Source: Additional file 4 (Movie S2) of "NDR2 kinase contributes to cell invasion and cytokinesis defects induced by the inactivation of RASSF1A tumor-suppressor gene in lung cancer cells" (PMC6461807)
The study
The authors work with human bronchial epithelial cells and lung cancer cell lines that lack the tumour suppressor RASSF1A. They reduce the related kinases NDR1 or NDR2 with siRNA or shRNA and examine cell movement, invasion, tumour growth, signalling and cell division.

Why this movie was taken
It belongs to the cell migration experiments. It shows H1650 human lung cancer cells, which are RASSF1A-null, transfected with siRNA against NDR2 and filmed on collagen IV. The companion movie (Additional file 3, Movie S1) shows H1650 cells given a non-silencing control siRNA (siNeg). This is a single greyscale transmitted-light view with no fluorescent marker. The printed clock runs from 0 to 90 min. The general methods give 2-min intervals and a x20 or x60 objective, but the clock and frame count suggest about 1 min per frame, so the interval is unsure. No scale bar is visible. It is not stated whether a wound was made in this culture or whether mitomycin C was present.

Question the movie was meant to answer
How do H1650 cells given siRNA against NDR2 behave and move, if at all, on collagen IV?

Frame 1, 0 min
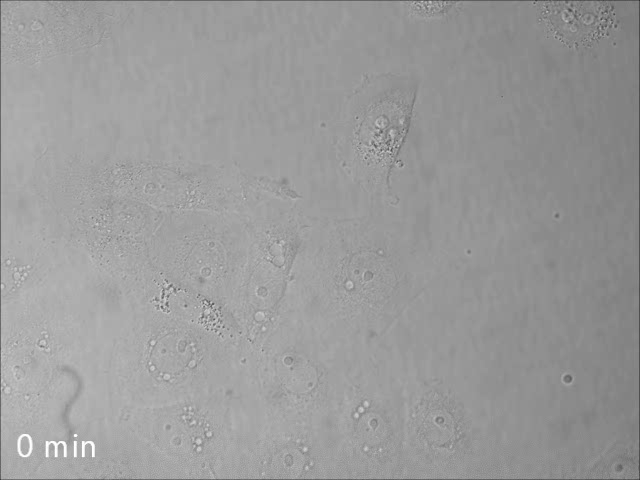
These are human lung adenocarcinoma cells attached to collagen IV, a basement-membrane protein they would normally grip through collagen-binding integrins such as α1β1 and α2β1. In general, an epithelial-derived cell crawls by pushing out an actin-driven lamellipodium, building new integrin adhesions beneath it, and then using Rho-controlled actomyosin to pull the rear free, while junctions restrain it within a group. RASSF1A normally feeds into this machinery through the Hippo kinases MST1/2, which can activate NDR1/2. H1650 lacks RASSF1A, so reducing NDR2 tests whether this kinase supports motility when its upstream regulator is gone. How far NDR2 was depleted cannot be seen here.

At the start, the cells are well spread and flat: their margins are so thin that they barely show, while nuclei with prominent nucleoli stand out. Many nuclei are ringed by round, smooth inclusions, probably lipid droplets or vacuoles, and some cells carry dense clusters of dark granules, perhaps lysosomes. Several cells abut one another in a loose sheet beside open substrate. One separate cell has a broad thin margin opposite a taut, straight edge that ends in a narrow tail, suggesting polarity and tension. Whether it is migrating cannot be judged from one frame.

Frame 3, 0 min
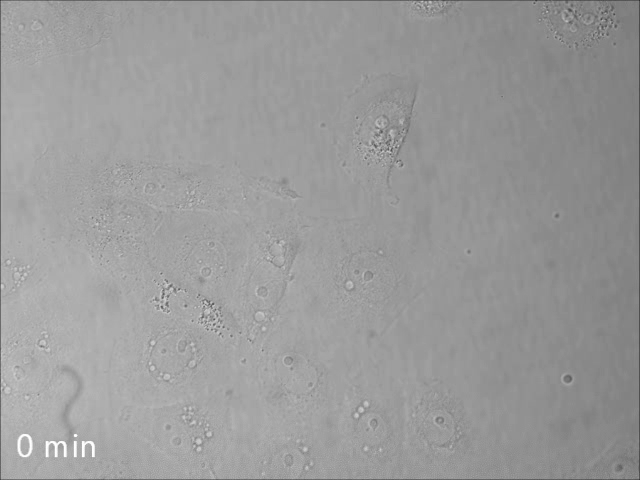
The cells give no information about movement yet, because the clock still reads 0 min and this appears to be the same exposure as the first frame shown again. The separate cell keeps its broad thin margin, taut straight edge and hooked tail, the neighbours in the loose sheet stay in contact, and every granule cluster, nucleolus and perinuclear inclusion is in exactly the same place.

Such perfect identity is not a biological stillness: living granules jitter even when a cell stays put. Epithelial-derived cancer cells in other studies typically crawl at a fraction of a micrometre per minute, so whole-cell displacement has to be judged over tens of minutes, although lamellipodia can ruffle faster. This view therefore serves only as a baseline and does not show that reducing NDR2 has stopped the cells.

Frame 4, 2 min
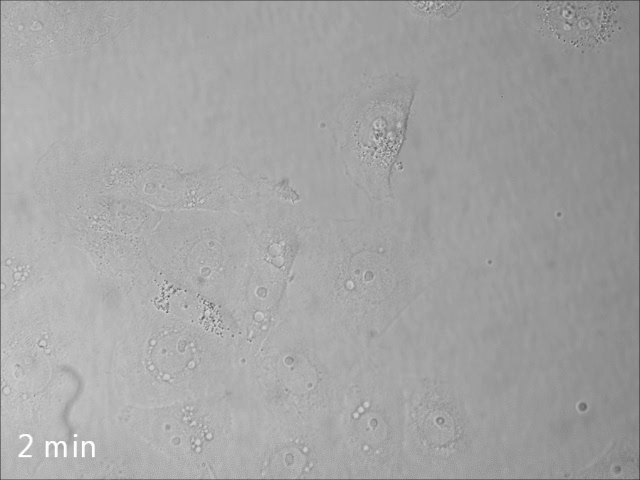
The cells are remodelling their edges, and at least one nucleus is turning, while the bodies stay put. The separate cell no longer shows the hooked tip of its tail, and the lower end now looks blunt, although its taut edge and nucleus have hardly moved. This fits local retraction: an adhesion to collagen IV probably let go and actomyosin drew the membrane in, although the thin margins look sharper across the field, so better visibility of the surrounding lamella may contribute.

The upper cell of the loose sheet keeps the tip of its process in the same place, but the tip has thickened and buckled into a more ridged edge, as expected of ruffling rather than withdrawal. In the upper-right cell, the three nucleoli have swung together by roughly 30 degrees, which suggests the nucleus is rotating.

The granule clusters and perinuclear inclusions of the sheet cells keep their places. The cells given NDR2 siRNA therefore have active edges, but two minutes is too short to judge net migration.

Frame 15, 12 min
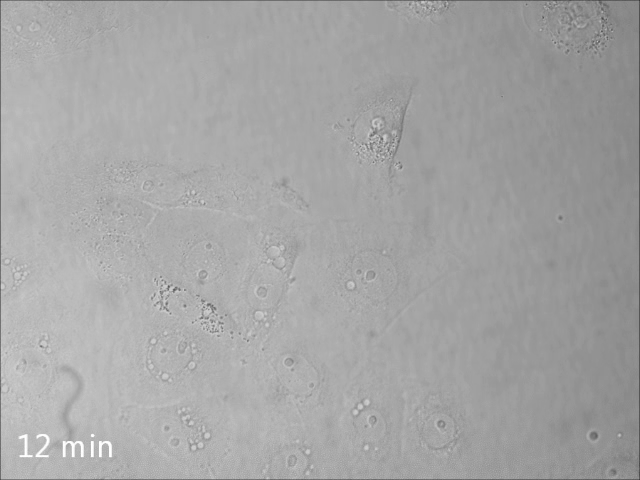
The cells are now extending some edges, although most cell bodies stay in place. The upper cell of the loose sheet advances the tip of its ruffled process by about a fifth of a nuclear diameter toward open substrate and smooths it, which fits actin-driven protrusion gaining a little ground after ruffling.

The cell at the sheet's open border has also lengthened its straight edge outward, probably as a thin lamella stretched between collagen IV adhesions.

The separate cell draws its taut edge slightly inward and shows a small ruffle on the opposite, broad margin, while its nucleus barely moves. That margin and the tail vary in visibility with focus, so neither can be called lost.

The most vigorous motion is inside the upper-right cell, whose nucleoli turn together through about 90 degrees between 2 and 8 min, while a rounded margin becomes visible beside it. The lower-left cell's two nucleoli also swing, more slowly. Cytoskeletal forces are thus turning nuclei within cells that are hardly moving. NDR2 siRNA has not abolished protrusion, but coordinated forward movement remains weak; without the control, its cause is unknown.

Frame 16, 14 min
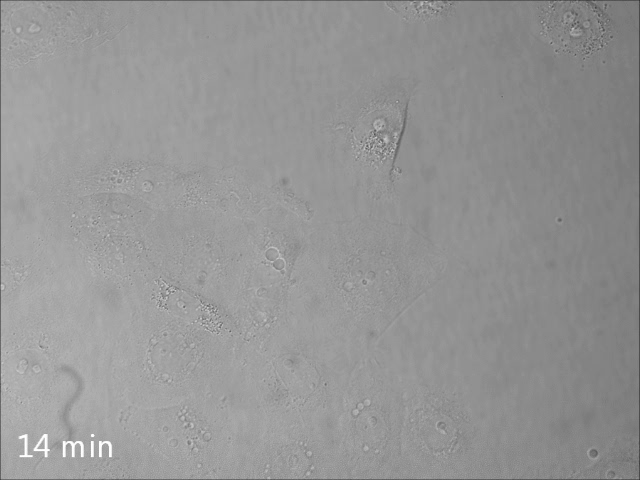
The cells make little measurable progress here; most of the apparent change comes from a focus shift toward their thin margins. Perinuclear inclusions fade and granules change contrast together in unrelated cells, while most nuclei and granule clusters hold their places. The bright boundary beneath the upper cell of the loose sheet also disappears, but this does not show that the junction has opened.

The new focus shows how widely these cells are spread. The border cell has a broad lamella that comes to a corner over open substrate, and the cell in the upper-left corner has a scalloped margin, probably from actin-driven ruffling. Part of the border cell's straight edge fades, but its outer corner remains, so the lamella has not been withdrawn. The separate cell keeps its taut edge, and the upper cell keeps its process, consistent with adhesions holding under tension. Spreading on collagen IV therefore persists after NDR2 siRNA, without clear net migration so far.

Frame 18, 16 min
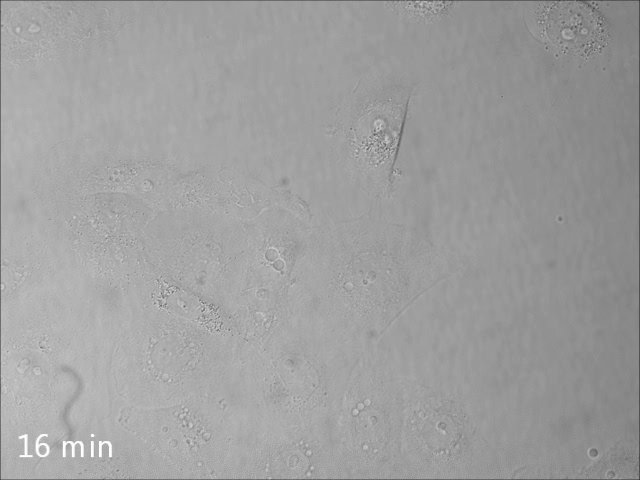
The cells remain anchored, with active margins but no clear net movement. The border cell's straight edge can again be followed well into open substrate, where it ends in a sharp corner. Such a concave edge between two points suggests a contractile actin bundle spanning collagen IV adhesions. The focal level stays where it moved at 14 min, so margins can now be compared more directly.

The upper cell of the loose sheet shows more distinct wavy ridges behind its process, probably ruffles or membrane folds. Its process and the separate cell's taut edge hold their places. Within the sheet, the granule-rich cell and its ringed neighbour keep their nuclei and inclusions essentially fixed.

The upper-right cell is the exception: its three nucleoli turn together by roughly 45 degrees in two minutes while the granules around them shift much less, so the nucleus is probably rotating inside the cell. After NDR2 siRNA, adhesion and tension thus persist without evident translocation, though two minutes cannot establish a migration defect.

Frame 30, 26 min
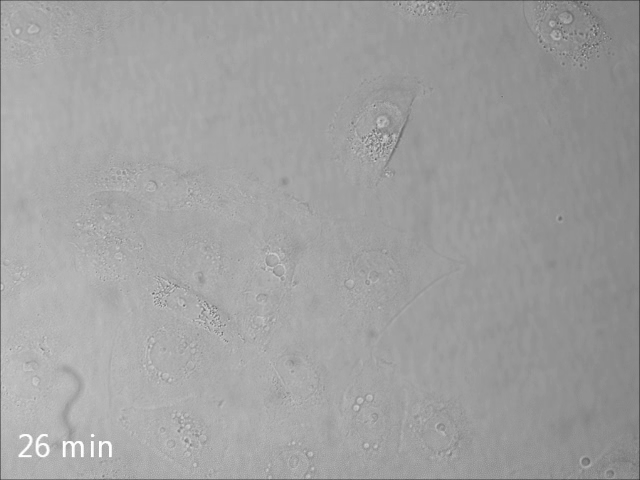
The cells are now reorganising internally and turning in place more than they travel. The separate cell swivels its taut edge: the upper end shifts outward, the lower end pulls in beneath the body, and the opposite margin forms a broad, ruffled arc. Its nucleus hardly moves. This suggests that actin is renewing the broad margin while lower adhesions slip or detach under actomyosin tension, an early step in reorientation.

In the cell at the lower left edge of the field, two nucleoli turn by about 70 degrees, from side by side to nearly one above the other, while the inclusions outside the nucleus stay put. The upper-right cell's nucleoli turn about half a revolution in the same ten minutes. The lower-left nucleoli keep a constant spacing, so their nucleus is rotating in the plane of the cell rather than tilting. In other cells such rotation is driven by dynein on microtubules and by actin coupled to the nuclear envelope.

The border cell holds its concave edge, supporting stable anchorage, and the granule-rich cell stays put. Cytoskeletal forces therefore remain active after NDR2 siRNA, with little net migration.

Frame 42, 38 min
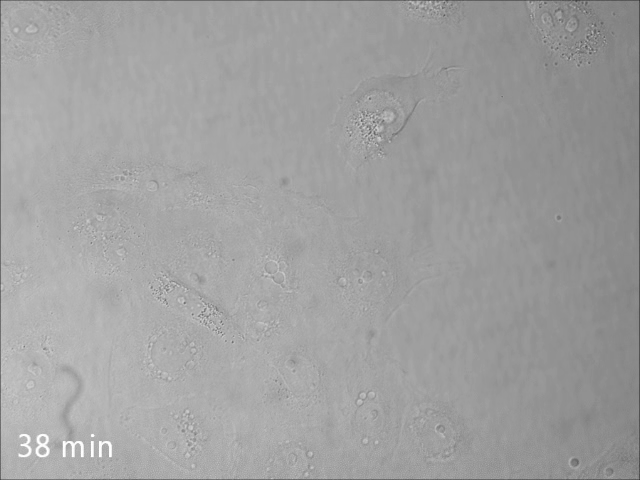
The separate cell is now polarising, pushing out a new front while its old anchor gives way. The upper end that swung outward earlier shows a small ruffle by 28-32 min, which spreads at 34-36 min into a process with a thin, ruffled fan. The rear yields over the same minutes rather than afterwards: the lower end draws in slowly from about 28 min and fastest after 34 min, carrying a small attached particle with it by nearly half a nuclear diameter, while the taut edge bends into a concave curve. This fits actin-driven protrusion and new adhesion to collagen IV coupled to rear detachment under actomyosin tension. The nucleus shifts about a fifth of its diameter toward the process, mostly after 32 min, and the granules spread beside it, so the body has begun to follow.

The border cell's straight edge also becomes more curved and its corner frays into fine strands from about 30 min, probably as adhesions yield, while the upper sheet cell's process thins and lengthens. Nucleoli keep turning in the lower-left and upper-right cells.

With NDR2 siRNA, at least one cell can therefore build a new front, but the sheet shows little net advance.

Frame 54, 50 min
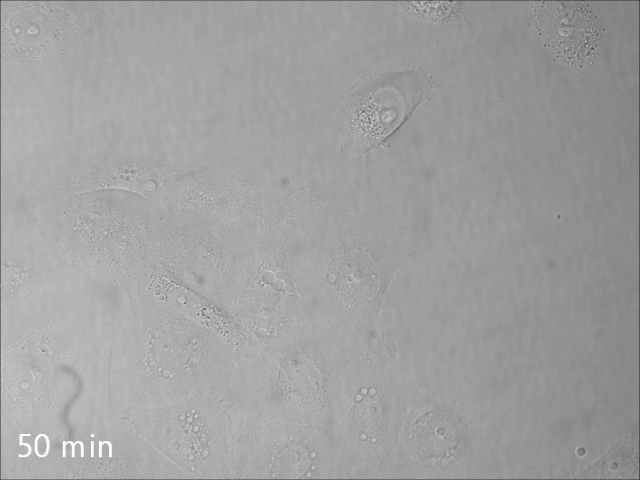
The separate cell is now withdrawing the front it had built, so its polarity did not become travel. Its long process and ruffled fan shorten within the first few minutes, a fan reaches out again around 46 min, and by 50 min only a blunt, finely serrated end remains. The lower end has also drawn in a little, while the nucleus holds the position it had just reached. Shortening from both ends suggests that new adhesions to collagen IV failed to mature, or that actomyosin tension outpulled them, so the new front now looks exploratory.

The border cell gives up the most ground. Its frayed outer lamella withdraws between 38 and 40 min to an edge drawn up against the nucleus, leaving parallel strands, probably retraction fibres, that fade by about 48 min. A smooth concave edge then forms nearer the body, and the nucleus moves about a quarter of its diameter away from open substrate, as expected when a front anchor releases and contraction pulls the cell back. The upper sheet cell's thin process is no longer visible, though focus may contribute.

Within the sheet, a cell with large vacuoles carries them slowly away from the upper cell. After NDR2 siRNA, protrusion persists but is poorly stabilised here; only the control could show whether NDR2 loss causes this.

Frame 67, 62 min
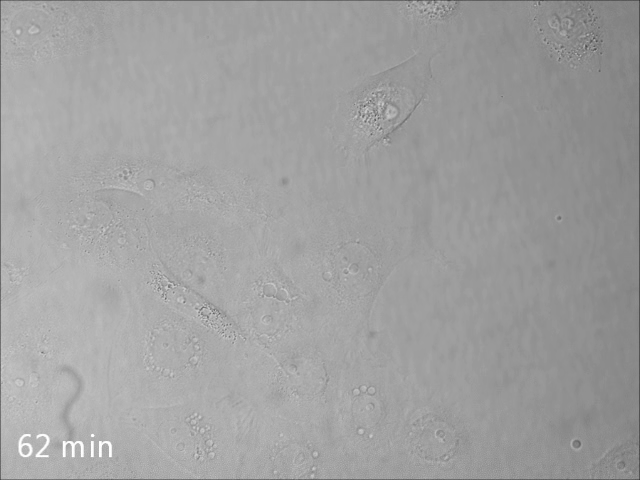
The separate cell is trying again: it rebuilds a process where the last one withdrew. A fan reappears at its blunt upper end within the first few minutes, then narrows into a thin, pointed extension flanked by inward-curving edges. The formerly ruffled upper margin also tightens into a nearly straight line toward the tip. This fits new actin protrusion gripping collagen IV, followed by actomyosin tension drawing the membrane taut between adhesions. The nucleus shifts only slightly toward the process and the rear stays attached, so the body has not yet followed.

The border cell regains reach only at its upper corner, which sends a thin arm over open substrate. The concave edge below that arm keeps easing inward, so the body has not recovered the ground it lost.

The clearest translocation is inside the sheet: the vacuolated cell carries its vacuoles about a quarter of a nuclear diameter further from the upper cell, with its nucleus moving the same way, and leaves faint parallel strands behind. These are probably adhesions or retraction fibres at a trailing edge. The granule-rich cell stays in place but narrows into a spindle and extends a thin process. After NDR2 siRNA, protrusion recurs in the separate cell, while slow body movement occurs within the sheet.

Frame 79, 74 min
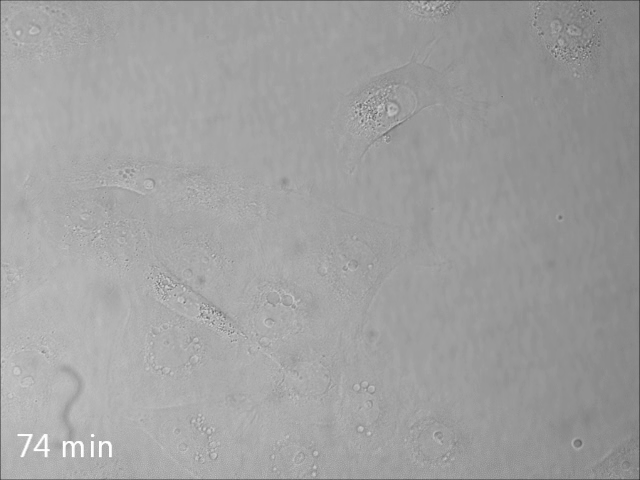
The separate cell is now steering its front sideways rather than following its pointed process. A small ruffle appears beside that process around 64-66 min, then spreads quickly at about 70-72 min into a broad lamella over open substrate. By 74 min the former point has given way to a blunt margin with fine spikes, probably retraction fibres still attached to collagen IV, while the new lobe has a streaked, ragged edge. Branched-actin growth at a side of the front as the old tip loses its hold would explain this turn. My 62 min reading of a preferred direction was therefore too narrow.

The taut edge bends into a deeper curve and the opposite end sharpens into a tail, consistent with tension between front and rear adhesions. The nucleus barely moves, so this is still shape change more than travel.

Nucleoli continue to pivot in the lower-left cell, while the granule-rich cell stays anchored. NDR2 siRNA has not prevented rapid, broad protrusion.

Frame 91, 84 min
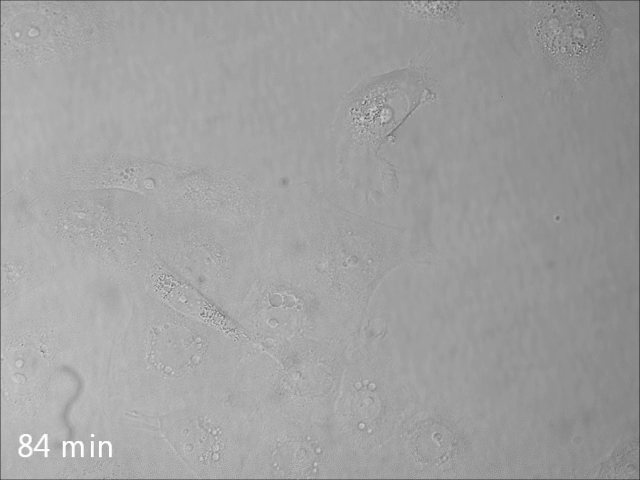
The separate cell is switching its polarity: the side front collapses and its former tail becomes a protruding edge. The lobe still reaches outward at 76 min, then by 78 min crumples into a small knob at the end of a straight, taut edge. This fits adhesions to collagen IV failing under actomyosin tension. At the same 78-80 min a thin lamella already spreads beyond the opposite end, where a tail had sharpened, and by 82-84 min it is a ruffled fan, so that end was not committed as a rear. Lost tension or actin regulators freed from the failed front may favour this quick switch, but neither is visible. The nucleus slips back only slightly.

A cell at the lower edge of the sheet draws in its outer corner between 76 and 80 min, leaving parallel strands, probably retraction fibres still bound to the substrate.

Nucleoli turn further in the lower-left cell, and the granule-rich cell stays anchored. After NDR2 siRNA, protrusion and detachment both work here, but directions keep changing and yield little travel; without the control, this cannot be attributed to NDR2.

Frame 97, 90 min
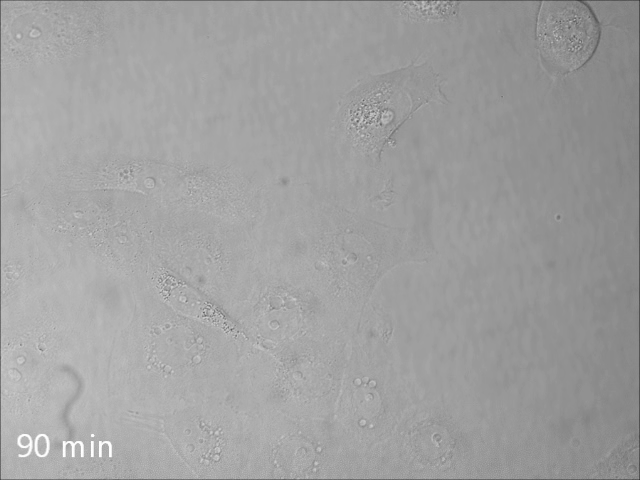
The upper-right cell is pulling in its widely spread margin, the most abrupt whole-cell shape change so far. Its outline sharpens by 86 min, then draws inward quickest at 88-90 min, leaving a smaller, thicker, steep-edged body with fine strands, probably retraction fibres still attached to collagen IV. Its large nucleoli, still distinct at 84 min, blur by 88 min and cannot be found at 90 min, while dark granules spread over the nuclear area. In other cells, dismantled integrin adhesions, retraction fibres and rounding mark mitotic entry (PMC9106588), and nucleoli disassemble in prophase (PMC5128728), so early mitotic rounding is the likeliest reading. No chromosomes can be made out, and a contractile collapse that thickens the body and blurs its nucleus remains possible.

The separate cell respreads its collapsed front: the knob flattens by 88 min and becomes a thin, spiked fan, while the taut edge slackens. At the opposite end the lamella folds into a strand, then shows a ruffled patch. The ground between patch and body still carries the fine texture of a very thin lamella, so the two ends still compete. The nucleus stays put.

The granule-rich and border cells hold their places. Over 90 min after NDR2 siRNA, edges protruded, contracted and detached repeatedly with little travel; comparison with siNeg is needed to attribute this to NDR2.

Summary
H1650 cells grip collagen IV, extend actin-driven margins, and use contraction to pull other edges free; travel requires these steps to stay aligned. Here they mostly did not. The separate cell swivelled (26 min), extended a front while its rear drew in (38 min), withdrew that front (50 min), rebuilt it (62 min) and turned it sideways (74 min). The front collapsed by 78 min, just as the opposite end began to spread, and had respread by 90 min. Its nucleus moved only about a third of its diameter, mostly between 32 and 44 min.

Within the sheet, a cell with large vacuoles carried them roughly one nuclear diameter away from the upper cell, mostly between 12 and 70 min, and its nucleus followed by about two thirds of that. The border cell's lamella withdrew at 38-40 min, and its nucleus and concave edge then drifted away from open substrate. The granule-rich cell kept its position but narrowed into a spindle, with a thin process by 62 min. Two nuclei rotated, and the upper-right cell rounded abruptly by 90 min. Adhesion and actomyosin are inferred, since neither was labelled.

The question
The movie answers this partly. After NDR2 siRNA, the cells stay attached and spread, and they protrude and retract repeatedly, but they make little sustained directional progress. The 38, 50, 62 and 90 min frames show the separate cell reshaping around a nucleus that shifts little. Comparing 0 with 62 and 90 min shows that movement is not abolished: the vacuolated cell shifts within the sheet, while the border cell moves away from open substrate rather than into it. The movie cannot show whether NDR2 loss reduces, increases or redirects migration. The siNeg movie shows a much denser sheet beside open substrate, whose contents shift largely together, partly perhaps from stage drift, so the two fields are not matched. In other lung cancer lines, NDR2 silencing under serum deprivation reduced filopodia and disturbed polarisation (PMC12847810); the unstable fronts here are compatible with that but do not test it. Matched density, tracks from many cells, knockdown confirmation and a scale are needed.

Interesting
1. The upper-right cell shrinks and thickens by 90 min, leaving strands attached, and its nucleoli disappear from view as it does so. Mitotic entry is more likely than contractile collapse, but no chromosomes are visible. Longer filming with a histone reporter would decide.

2. Nuclei rotate. The lower-left cell's two nucleoli turn steadily in one direction through nearly a full circle in 90 min, about 4 degrees per minute, keeping their spacing, so tilt is unlikely. The upper-right nucleus turns about twice, at around 20 degrees per minute for the first 20 min and hardly at all after about 62 min. Cytoskeletal forces may be turning nuclei poorly coupled to a stable polarity axis. I am confident of rotation and unsure of any NDR2 link. Labelled centrosomes, dynein inhibition, and comparison with siNeg and siRNA-resistant NDR2 rescue would test this.

3. A ruffled patch lies beyond the separate cell at 90 min. Faint texture still joins it to the body, so it is probably the raised edge of a very thin lamella rather than a shed fragment. A membrane label with actin imaging would confirm this.

